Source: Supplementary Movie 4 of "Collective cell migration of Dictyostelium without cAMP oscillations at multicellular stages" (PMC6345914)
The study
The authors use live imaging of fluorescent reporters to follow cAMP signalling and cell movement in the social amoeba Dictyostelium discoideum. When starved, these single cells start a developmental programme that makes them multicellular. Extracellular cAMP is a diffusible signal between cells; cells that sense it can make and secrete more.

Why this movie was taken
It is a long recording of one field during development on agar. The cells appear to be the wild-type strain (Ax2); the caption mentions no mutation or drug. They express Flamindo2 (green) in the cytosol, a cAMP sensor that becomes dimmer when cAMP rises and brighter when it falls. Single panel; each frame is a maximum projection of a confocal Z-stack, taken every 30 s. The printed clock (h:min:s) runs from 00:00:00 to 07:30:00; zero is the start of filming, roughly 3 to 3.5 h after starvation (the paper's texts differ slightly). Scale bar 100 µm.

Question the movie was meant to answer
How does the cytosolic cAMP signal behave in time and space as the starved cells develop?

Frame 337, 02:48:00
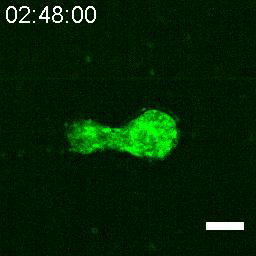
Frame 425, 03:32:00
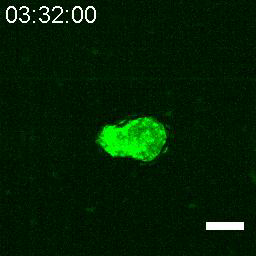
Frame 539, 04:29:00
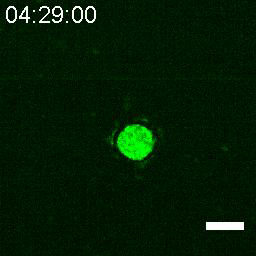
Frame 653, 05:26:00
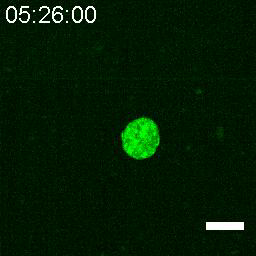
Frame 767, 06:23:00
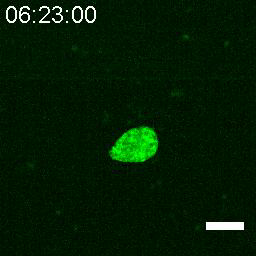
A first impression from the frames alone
Rotating cAMP wave gives way to near-synchronous whole-mound pulses as the body compacts. Seen: bright and dim Flamindo2 sectors circle until about 04:00. The two sides then alternate, and from about 04:15 almost the whole body dims and recovers together every five to six minutes. The footprint shrinks to about 100 µm over the same period. Established: a rotating wave in an excitable medium needs enough room for its core and refractory tail. Inference: the mass may become too small to hold a spiral, coupling may become faster, or a new pacemaker may fire the whole body. The rhythm also slows at the switch, from about 3 to 3.5 min to 5 to 6 min, as expected if re-entry is replaced by a pacemaker. A vertical or scroll wave could look synchronous in a maximum projection.

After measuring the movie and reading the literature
Circling cAMP wave becomes whole-mound pulses as mound tightens
In two of three wild-type slime-mould mounds, a cAMP wave that first circled inside the mound slowed and was lost as the mound compacted, and almost the whole visible body then dimmed and recovered together every five minutes or so.

The first reader's observation holds in Movie 4. At 200-225 min one counter-clockwise cAMP wave circles a single phase singularity about 50 µm inside the edge, and the whole-body component is 6% of the variance. From about 255 min until fading at about 333 min, 77-88% of the variance is shared, coherence is 0.98-0.99, and timing varies by under 0.2 min SD across roughly 110 µm. The rhythm later stops while filming continues, and an acaA-null mound shows only weak fluctuations. Brightness does correlate with footprint (0.43), and the dark background is a weak flicker test.

The rhythm does not simply switch. Rotation slows from 2.3-2.4 to about 3.7 min over roughly an hour before it is lost; then the period jumps to 5-5.5 min. In Movie 9, a separate mound, the period lengthens from 3.65 to 4.76 min without a clear jump while coherence rises to 0.98. The sector measure there is less impressive (0.43), and one intermediate window is incoherent.

How rotation ends differs. In Movie 9 the core drifts from 58 to 33 µm from the edge and disappears, leaving a one-way wave. In Movie 4 it stays near 48-50 µm, shifts in one window and breaks into several defects. Core drift is therefore 1 of 2.

The synchrony is not universal: 2 of 3 wild-type tight mounds show it. Movie 2's tight mound has a clear travelling wave.

The cause is untested. A fixed size limit is unlikely, because Movie 2's loose mound rotates at an estimated 72-89 µm, smaller than the 106-119 µm of the pulsing mounds. A pacemaker fits Movie 4 better than Movie 9. The authors report top-to-bottom waves in tight mounds. In simulation such a wave, seen from below, projects as coherence 0.99-1.00 with at most 0.14 min of edge lag, which my measurement cannot separate from true synchrony; seen from above it would have shown. The viewing side for this movie is not stated. Only the raw Z-stack would decide.

The paper states the rotational and top-to-bottom geometries and the 2.47 to 4.70 min change, and plots this mound from one small region. It does not describe the projected synchrony, the slowing within rotation or the core's fate. PMC10027319 describes spiral break-up to multi-armed spirals, a different outcome. Siegert & Weijer 1995 could not be opened and may be closer. This is a new view of a known transition, resting on two mounds with one counter-example.

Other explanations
1. True synchrony through the depth (about 30%). For: R 0.98-0.99 in 2 of 3 mounds; Supplementary Fig. 4d single-cell tight-mound traces are largely in phase, positions not given. Against: Movie 2's tight mound has a clear gradient. Test needed: Z-stack; not available.

2. Body too small to hold a spiral. For: 2 of 2 confocal mounds pulse at 106-119 µm, at about 7.5-9 h and 10.7-11 h after starvation by the stated filming times. Against a fixed limit: 1 of 1 smaller mound (Movie 2 loose, estimated 72-89 µm) rotates, and its tight stage is of similar size without rotation. Movie 2 is epifluorescence, and its edge comes from temporal variation, so size is approximate. Relative compaction is not excluded.

3. A new pacemaker takes over. For: period jumps 3.65 to 5.4 min in Movie 4, and a weak 4-5 min common mode coexists with 3.5 min rotation. Against: Movie 9 lengthens without a clear jump (1 of 2 each way).

4. Vertical-axis scroll wave hidden by projection: the one-armed form simulated keeps R near 0; tilted or twisted scrolls were not simulated.

5. Flicker or focus: unlikely, not fully excluded (weak background test, footprint correlation 0.43).

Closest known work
Nearest: PMC6345914 (source, opened): same mound, same change of period and wave geometry. Left as new: in-plane near-synchrony in 2 of 3 mounds, slowing before loss in 2 of 2, and the core's fate.

PMC10027319 (opened in passages): Flamindo2 phase singularity in aggregates; the spiral breaks up through out-of-phase patches, somewhat like Movie 4, but ends as a multi-armed spiral.

PMC6478855 (opened in passages): FRET cAMP waves persist in mounds and slugs; tip-to-back waves in slugs; no rotation-to-synchrony switch in the passages read.

PMC9300675 (opened in passages): calcium waves in early and late mounds, lost at tip elongation.

PMC9623536 (opened in passages): rotating cells in mounds; cites cAMP waves from the mound centre.

Siegert & Weijer 1995, 'Spiral and concentric waves organize multicellular Dictyostelium mounds': seen only as a citation. It may hold the same transition; not checked.

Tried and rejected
Fixed size limit: a smaller mound rotates (Movie 2). One-armed vertical scroll wave: R near 0 in simulation. Repeated frames: none. Aliasing: 1 min sampling is near the limit for 2.3-2.8 min rotation, but the paper's 30 s data give 2.47 min. Direction of travel during pulses: slopes small and change sign, none claimed. Steady core drift in Movie 4: rejected; the core stays 48-50 µm from the edge at 206-230 min, one window shows 29 µm, and at 254 min a +1 defect is 39 µm inside. Movie 9 at 150 min: low-amplitude 2.2 min peak with three defects, R 0.15, so the passage into synchrony is not smooth there.

